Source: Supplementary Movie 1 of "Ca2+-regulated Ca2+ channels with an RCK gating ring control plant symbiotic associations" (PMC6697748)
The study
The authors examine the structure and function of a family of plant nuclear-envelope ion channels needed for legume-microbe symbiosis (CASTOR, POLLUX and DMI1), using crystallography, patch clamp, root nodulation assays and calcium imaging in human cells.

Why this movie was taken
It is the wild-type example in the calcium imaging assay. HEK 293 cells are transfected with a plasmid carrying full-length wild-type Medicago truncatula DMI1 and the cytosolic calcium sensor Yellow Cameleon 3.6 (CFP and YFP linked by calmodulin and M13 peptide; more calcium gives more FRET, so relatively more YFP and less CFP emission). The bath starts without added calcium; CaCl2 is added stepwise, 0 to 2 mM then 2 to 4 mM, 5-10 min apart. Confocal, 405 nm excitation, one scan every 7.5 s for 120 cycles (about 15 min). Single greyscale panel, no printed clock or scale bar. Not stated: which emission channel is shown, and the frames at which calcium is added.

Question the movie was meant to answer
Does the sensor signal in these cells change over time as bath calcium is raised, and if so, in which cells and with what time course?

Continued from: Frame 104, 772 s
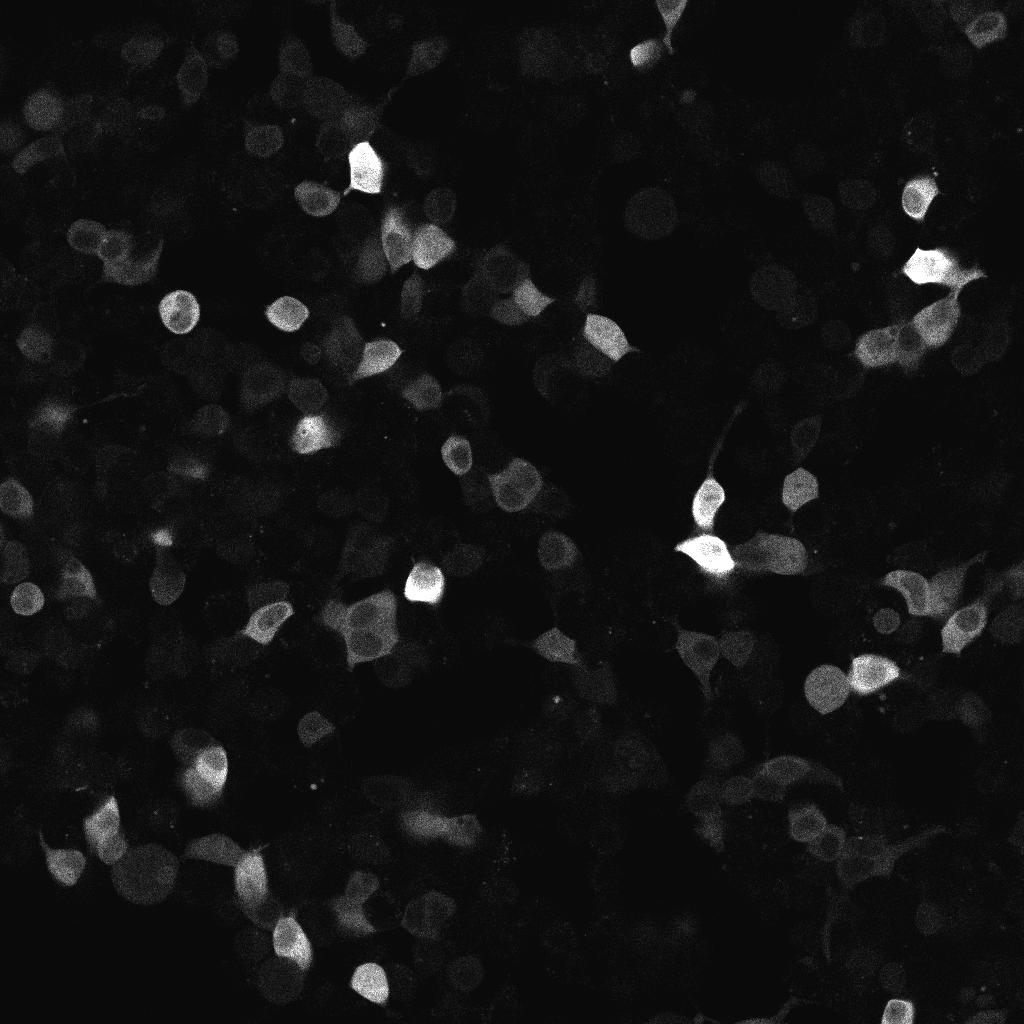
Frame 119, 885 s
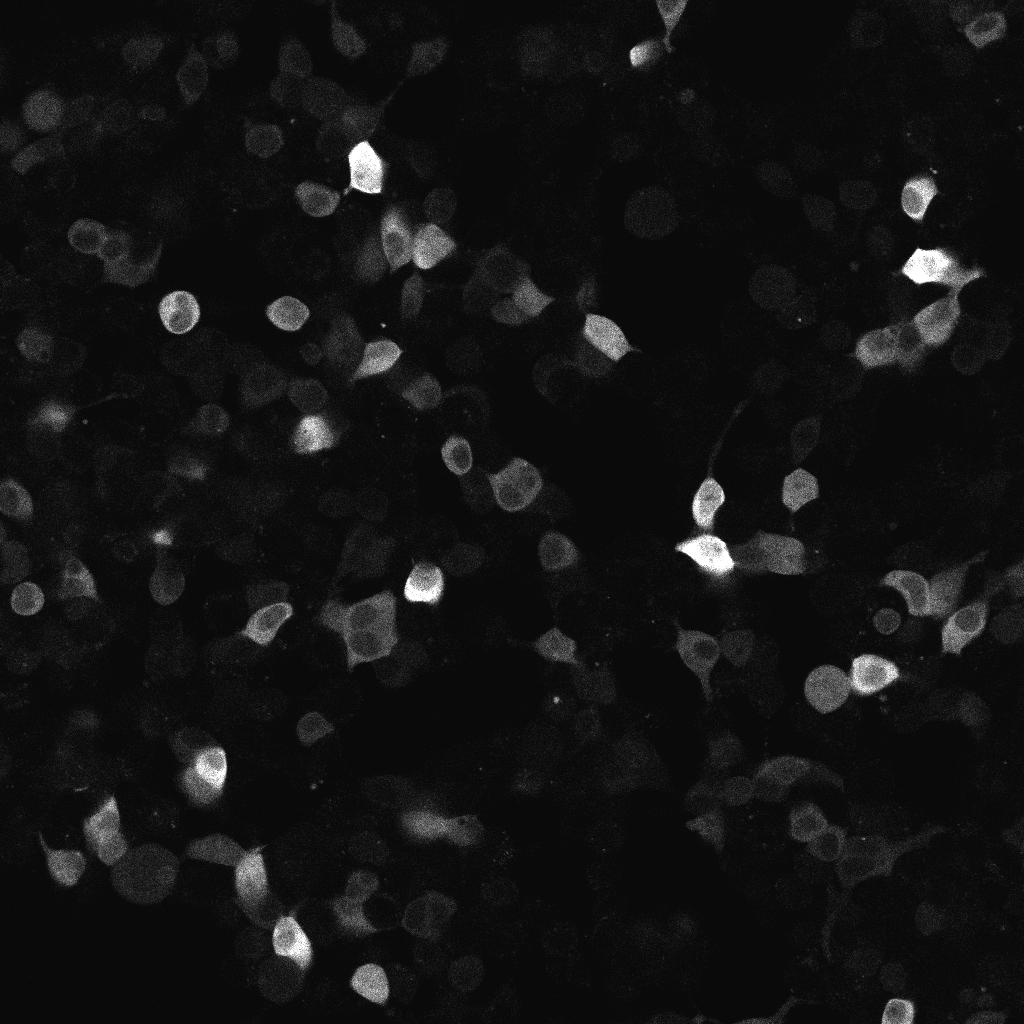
The cells are still spiking at 885 s, close to the end, with 44 of 102 active and about six transients per scan. Nine of them are at a peak in this scan, including the bright cell of the overlapping pair at the lower left, up about 27%, and the paired-nuclei cell near the centre. The polygonal cell beside the saturated one fires three times, at about 780, 810 and 848 s. If both additions were made as described, the cells have met 4 mM calcium without a shared step, a plateau or a faster pace.

Such steady spiking for nearly 15 min means that the cells keep refilling whatever store or gradient feeds it. The cause remains open: DMI1, the cells' own IP3 receptors, or a response to the 405 nm light. Only cells without DMI1 would separate these.

The spherical cell fires once more, near 815 s, and stays undivided. The faint cell in the lower right pushes out a new lobe, another turn of its blebbing. The small spots left of centre become fainter but remain visible, so vacuoles are still possible.

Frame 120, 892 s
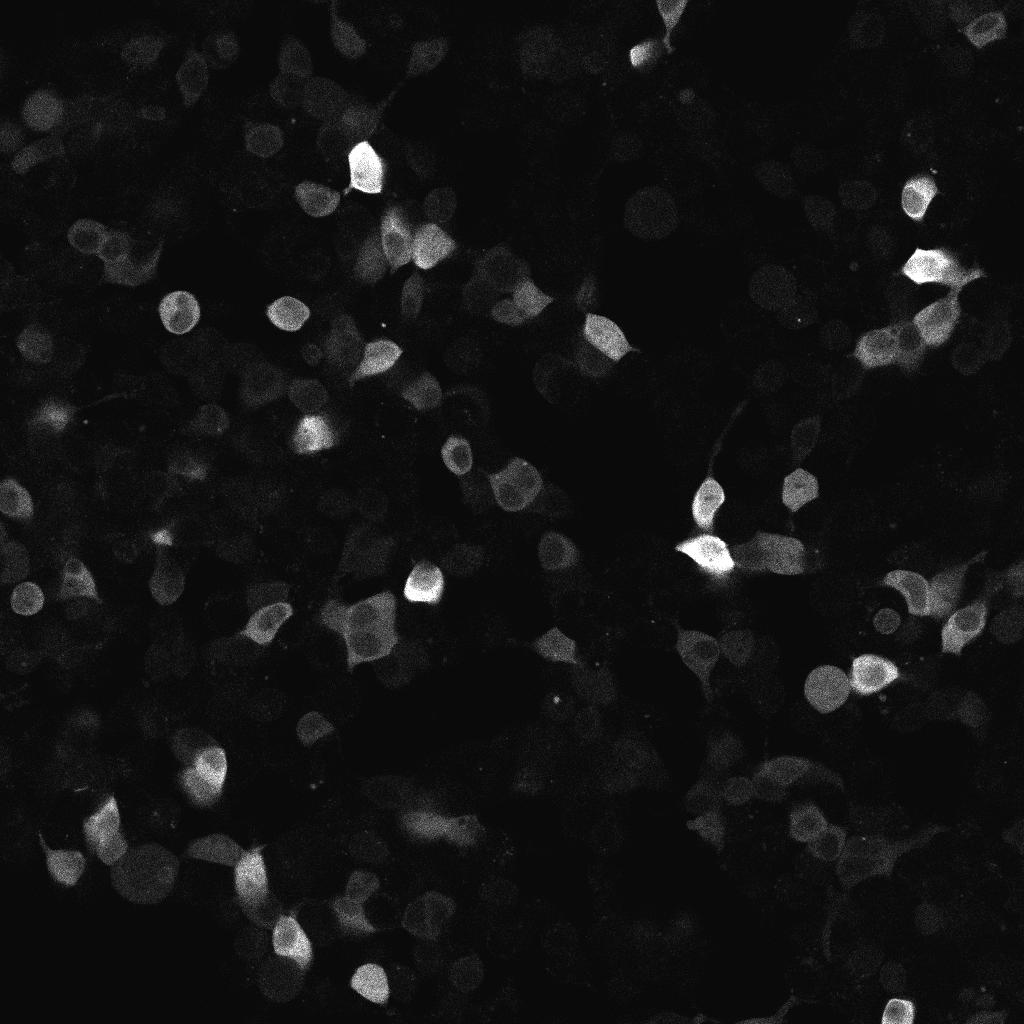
The cells end the recording still spiking, but different ones are lit from one scan earlier: most of the nine cells at a peak at 885 s have dropped back, and about three others are now raised. In the overlapping pair at the lower left, the bright cell loses its 27% rise within this single scan while its dimmer partner does not change. The new contrast at their border is therefore a calcium spike ending. The spherical cell is still undivided, so its state stays unresolved.

Over the whole movie, about two thirds of the cells followed fire at least once and 41 of 102 fire ten times or more, while about a third stay silent. The spikes run from the first scans to the last at a nearly constant overall pace, so raising bath calcium produces no visible step. The movie shows ongoing, unsynchronised calcium oscillations in individual DMI1-transfected cells. It does not show that DMI1 causes them. The YFP/CFP ratio, aligned to the addition times, and cells without DMI1 are needed.

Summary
HEK 293 cells hold cytosolic calcium near 100 nM by pumping it out and into the ER. Here they also make *Medicago* DMI1, normally a nuclear-envelope cation channel. Yellow Cameleon 3.6 reports calcium through FRET. From the first scans to 892 s, many cells fire brief calcium transients: the sensor signal of one whole cell, nucleus included, rises by about 15-30% within one 7.5 s scan and usually falls back in one or two more. Of 102 cells that could be followed, 67 fire at least once, 41 ten times or more, and 35 never; in busier cells the typical gap is about 40 s. Neighbours fire independently, and there are no matching brief falls, which argues against focus or lamp flicker. The upward peaks suggest that YFP emission is shown. Beneath the spikes, the median cell slowly loses about 13% of its signal, probably by bleaching and focus drift. The authors describe this movie as showing FRET oscillations, which agrees. The source is probably stores, plasma-membrane entry, or both; a role for DMI1 is likely on the study's logic but untested here.

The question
Yes, the sensor signal changes over time, as repeated, unsynchronised spikes in individual cells rather than a common rise. The responding cells are scattered across the field: about 43-52 of the 102 are active in any two-minute interval. What the movie does not show is a link to the calcium steps. The overall rate stays at about six to eight transients per scan throughout, spike size is unchanged, and no step or plateau appears. Spiking already runs at the start, when the bath should hold no added calcium, so either stores supply it, as oscillations can persist without entry in many cell types (PMC12341962), or calcium was present earlier than stated. The addition times are not given. Scans every 7.5 s also miss faster events, and saturated cells cannot be judged. YFP/CFP ratios aligned to the additions, and cells lacking DMI1, are needed to assign the spikes to DMI1.

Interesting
First, brighter cells spike more: 92% of the brightest quarter fire at least twice, against 35% of the dimmest. If sensor and DMI1 doses go together, this could mean that more DMI1 gives more spiking. Confidence is moderate to low, because dim cells may be diluted by overlapping neighbours, and the sensor itself binds calcium. Tagged DMI1 and a sensor-only control would test it.

Second, the spherical cell at the lower right, evenly filled and undivided for 892 s, fires about 19 times, with a near-regular 15 s rhythm around 345-390 s and only two transients in the last 200 s. It could be mitotic, with its nuclear envelope open, or rounded and loosely attached. If mitotic, it would be spiking without an intact envelope, which would favour the ER as the source. Confidence is low; a DNA dye and faster imaging would decide.

Third, the central cell with two sensor-poor nuclei in one outline fires only once, at 412 s, and takes about 20 s to recover, longer than most. It may be binucleate after failed cytokinesis, with both halves rising together because they share one cytosol. Confidence is low; a membrane dye and z-stack would tell.

